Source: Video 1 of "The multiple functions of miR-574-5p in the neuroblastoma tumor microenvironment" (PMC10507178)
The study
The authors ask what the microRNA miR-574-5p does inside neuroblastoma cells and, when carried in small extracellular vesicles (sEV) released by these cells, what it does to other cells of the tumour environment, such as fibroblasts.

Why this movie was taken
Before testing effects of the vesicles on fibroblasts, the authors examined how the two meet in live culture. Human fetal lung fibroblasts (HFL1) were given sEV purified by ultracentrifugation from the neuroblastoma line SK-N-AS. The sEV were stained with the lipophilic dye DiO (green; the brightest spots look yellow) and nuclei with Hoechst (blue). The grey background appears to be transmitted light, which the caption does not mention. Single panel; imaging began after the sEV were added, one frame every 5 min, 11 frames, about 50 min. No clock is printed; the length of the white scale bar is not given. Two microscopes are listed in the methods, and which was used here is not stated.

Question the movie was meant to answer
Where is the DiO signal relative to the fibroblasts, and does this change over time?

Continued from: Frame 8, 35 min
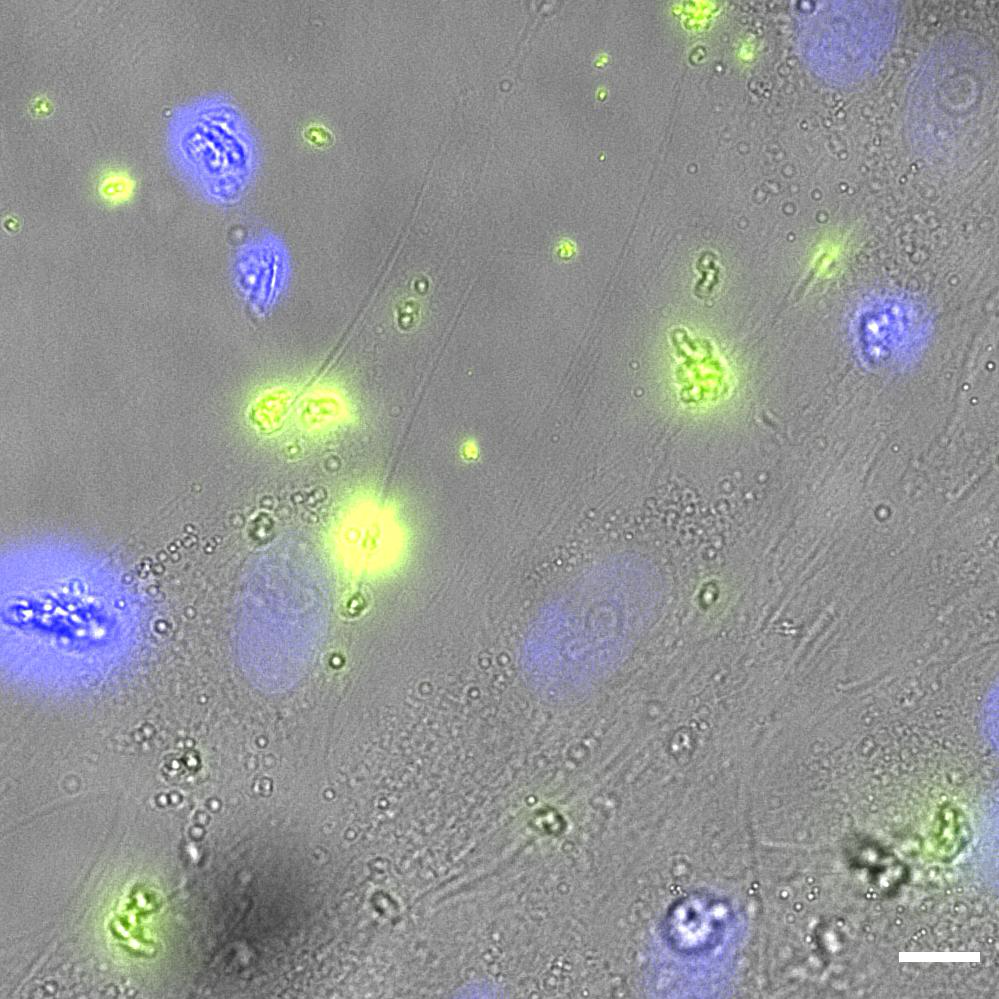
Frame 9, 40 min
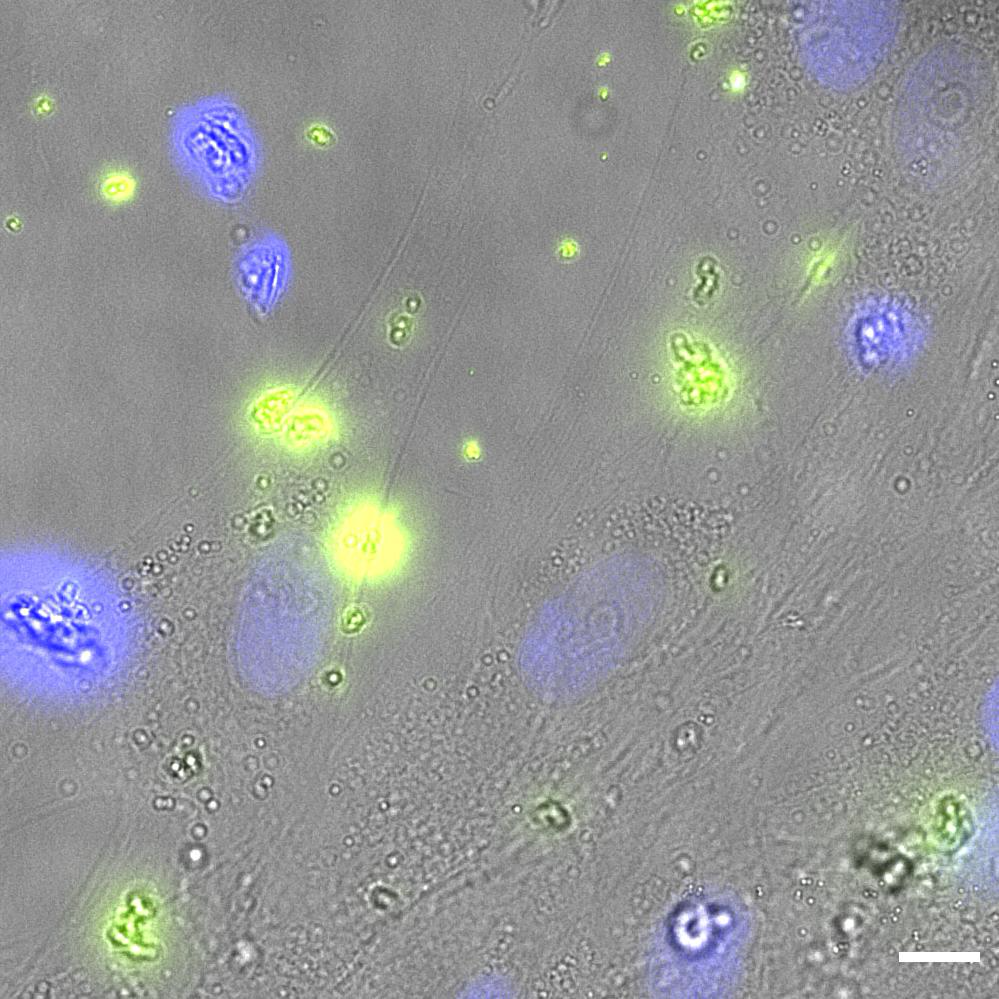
The fibroblast is probably still hauling surface cargo, and this transport may reach past the nucleus. The bright DiO body moved on at about 0.4 to 0.6 µm/min and now presses against the anchored cluster. Two outlines remain within the merged glow, so this is contact, not demonstrated fusion. The outermost particle has caught up with the trailing cluster and the two moved together, at roughly 0.4 µm/min. A faint body now clear of the anchored cluster is probably the leading companion.

Beside the nucleus, the stationary large DiO body now contrasts with two weakly labelled bodies that each slid about 0.3 to 0.4 µm/min along the nuclear flank, away from it. Cargo there does not simply gather at the nucleus, as capture by a perinuclear compartment would predict; flow along the cell's long axis or a local current fits better.

Over the right-hand fibres, particles again moved the opposite way, probably on another cell or in an eddy. Farther along those fibres, another fibroblast is slowly drawing in: its spread nucleus crept about 0.3 µm/min, and a streak-like DiO body beside its granular cytoplasm moved along by a similar, slightly smaller amount. The loosely held Hoechst-bright clump turned again. Diffuse cytoplasmic DiO has still not visibly risen.

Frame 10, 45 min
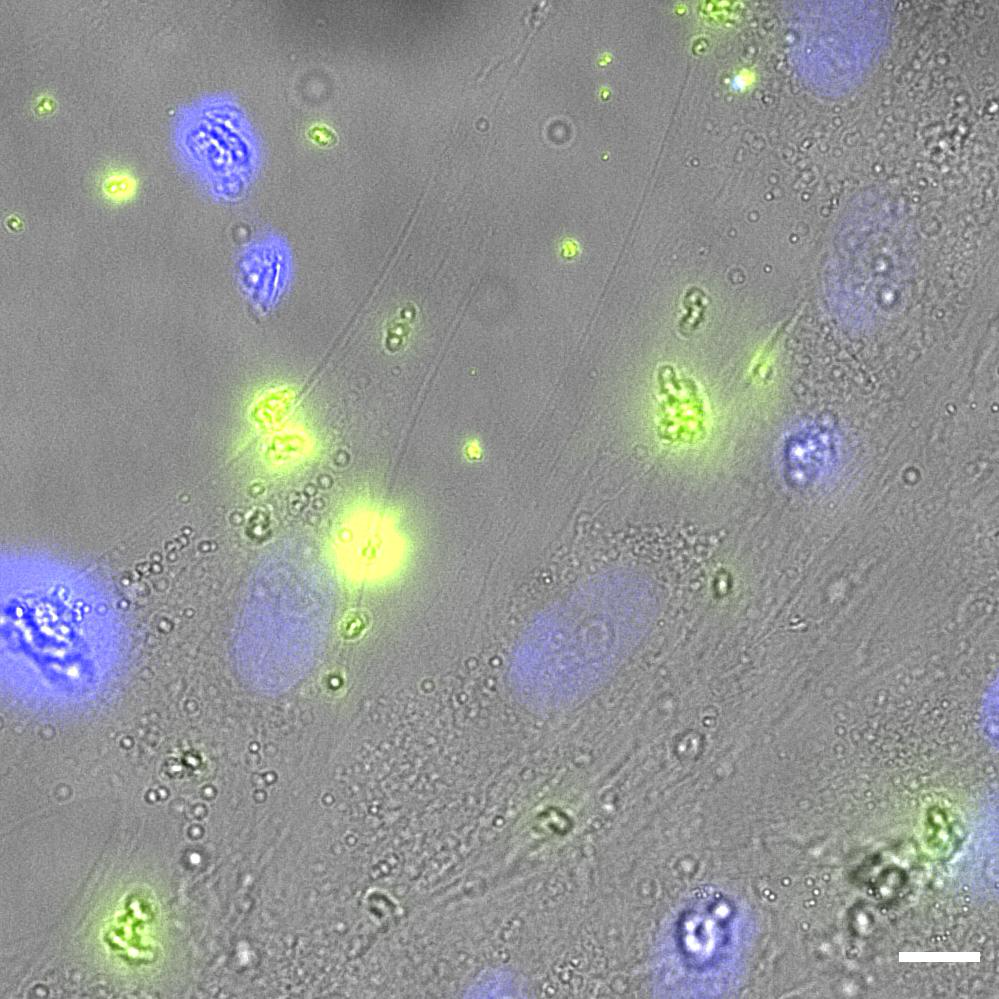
A fibroblast has abruptly shortened or recoiled, and DiO cargo moved with it. Its spread nucleus shifted about one nuclear length toward the central fibroblast, some 3 to 4 µm/min on the nuclear scale if spread over the whole interval, and its granular cytoplasm followed. The nearby Hoechst-bright clump went about four fifths as far and the streak-like DiO body about two thirds. The large DiO aggregate moved only about a quarter as far, and the central nucleus about a tenth, in the same direction. Farther off, cargo that had been moving the other way stopped or reversed. Fixed DiO spots nearby exclude a stage jump.

This graded pull is probably actomyosin tension released when rear adhesions gave way, passed on to neighbours through contacts or overlying surface; light or vesicle stress could contribute. It suggests that the streak and clump are attached to this cell, but shared movement does not place DiO inside it.

Along the thin process, the bright body slid past the anchored cluster at about 0.6 µm/min with both outlines intact, so their contact was not fusion. The trailing pair nearly stopped. No diffuse cytoplasmic DiO has visibly risen.

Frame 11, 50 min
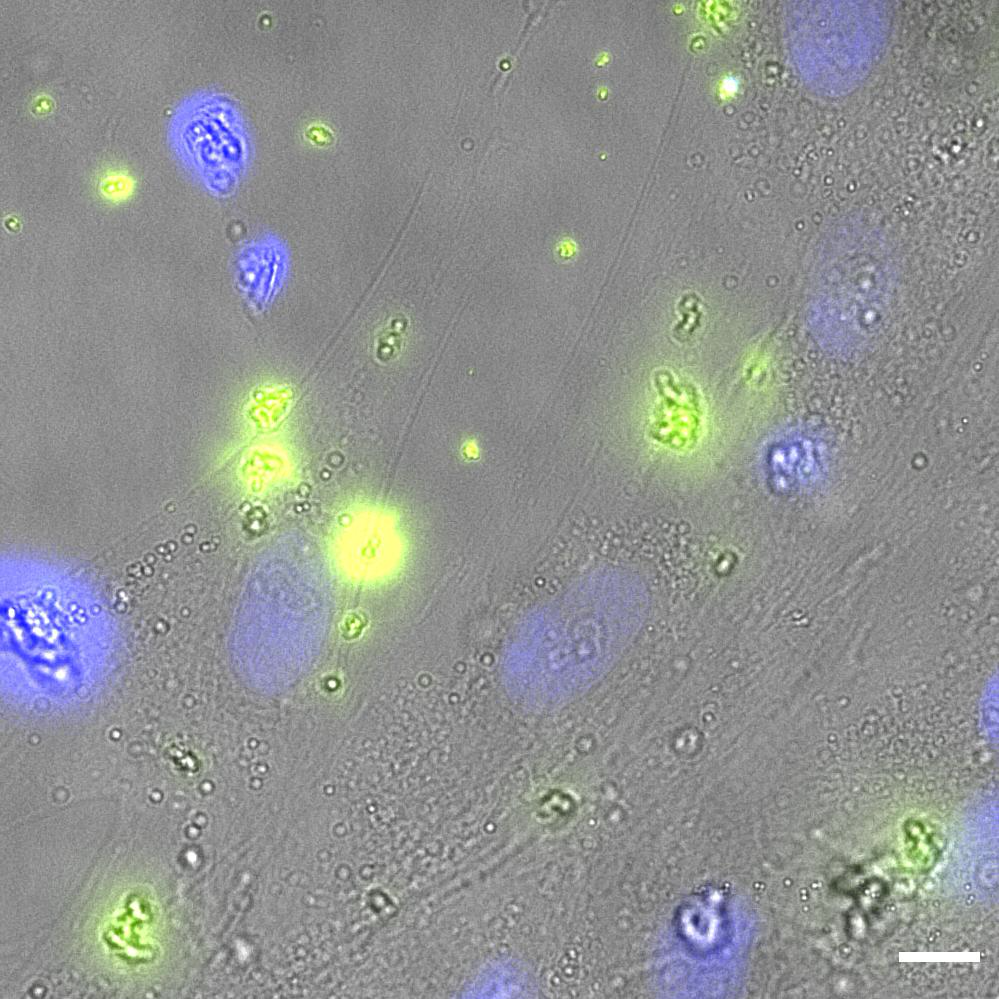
The recoiling fibroblast is still drawing in, but far more slowly. Its nucleus moved on in the same direction at about 0.5 to 0.7 µm/min on the nuclear scale, without springing back, as expected when a sudden loss of tension gives way to slower contraction. The Hoechst-bright clump moved about half as far and the DiO streak hardly at all, so the streak is only partly coupled to this cell. The right-hand DiO clump was also still moving in the direction of the recoil. Particles over the nearby fibres moved the opposite way, which fits surface flow separate from cell-body movement, though a current could do the same.

Along the thin process, the bright DiO body has separated further from the anchored cluster, at about 0.5 to 0.6 µm/min, and met a smaller body ahead; overlap does not show fusion. The trailing pair followed more slowly. The large perinuclear body and its two weak neighbours stayed put.

After 50 minutes, DiO associates with fibroblasts mainly as discrete, partly mobile bodies. With no visible diffuse cytoplasmic rise, dim signal clipped by the display and no depth information, internalization remains unproven.

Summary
Spread lung fibroblasts held vesicle-derived DiO material in a traffic of discrete bodies, some anchored, some carried along. At 0 min a large body already lay beside a fibroblast nucleus, and it stayed there to 50 min. More material settled onto the culture: clusters came into focus by 10 and 25 min. Along a thin process, one bright body travelled toward the cell body from 0 to 50 min, averaging roughly 0.6 µm/min if a spread nucleus is 15 to 20 µm long. A faint body went ahead of it and a smaller cluster trailed behind. The bright body met an anchored cluster at 40 min and had moved past it by 50 min, both still distinct. Particles with little or no label moved similarly, so actin-driven surface flow is the likeliest carrier, with local currents not excluded.

Another fibroblast's nucleus crept inward at about 0.3 µm/min between 10 and 40 min, jumped about one nuclear length by 45 min, then slowed. This fits rear release under actomyosin tension. Nearby DiO bodies shifted with it by smaller amounts. Cytoplasmic DiO never visibly rose, though the display would hide a dim rise.

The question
The movie answers the question partly. DiO lies in discrete bodies beside spread nuclei, along thin processes, over fibres and in areas without a clear cell edge (0 and 15 min). Its distribution changes: new bodies come into focus by 10, 15 and 25 min, one travels toward a cell body (0, 15, 25, 40 and 50 min), another leaves a nuclear edge (25 to 40 min), and others shift with a recoiling cell (40 to 50 min). Many spots stay fixed. This shows association and movement, but not uptake: without depth information or a membrane marker, on and in look alike. The bodies are far larger than single sEV, and no dye-only control is shown. With another lipophilic dye, PKH26, dye particles were taken up by cells and could not be told from labelled sEV (PMC12087298), so dye aggregates remain possible.

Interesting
First, well labelled and barely labelled particles move inward together along one process, while over the right-hand fibres others move the opposite way for most of the movie, and small DiO spots stay fixed. Fibroblasts may gather or shift vesicle clusters by unselective surface flow, each cell in its own direction, before any uptake. The pace lies within published actin flow rates (PMC2535565). I am confident of the movement and less sure of the mechanism. Inert beads added with the sEV, actin or myosin inhibitors, and a cell-free field to measure currents would test it.

Second, the recoil at 45 min moved material in a graded way: the nucleus furthest, then the Hoechst-bright clump, the streak-like DiO body and the large DiO aggregate, with the neighbouring nucleus moving about a tenth as far. Cell contraction may therefore redistribute vesicle material, even on neighbours. I am confident of the displacements, less so of the linkage. Hoechst dimmed markedly from the first minutes, so light stress is a possible cause. Adhesion and traction imaging would test the linkage, and untreated and unilluminated cultures the cause.

Third, the bright body touched the anchored cluster and left it intact, whereas the outermost particle joined the trailing cluster by 40 min and stayed beside it. Contact can thus lead to separation or sticking, with no merging seen. I am fairly confident for the first case. Two-colour sEV batches, z-stacks and surface-dye quenching would reveal exchange and location.

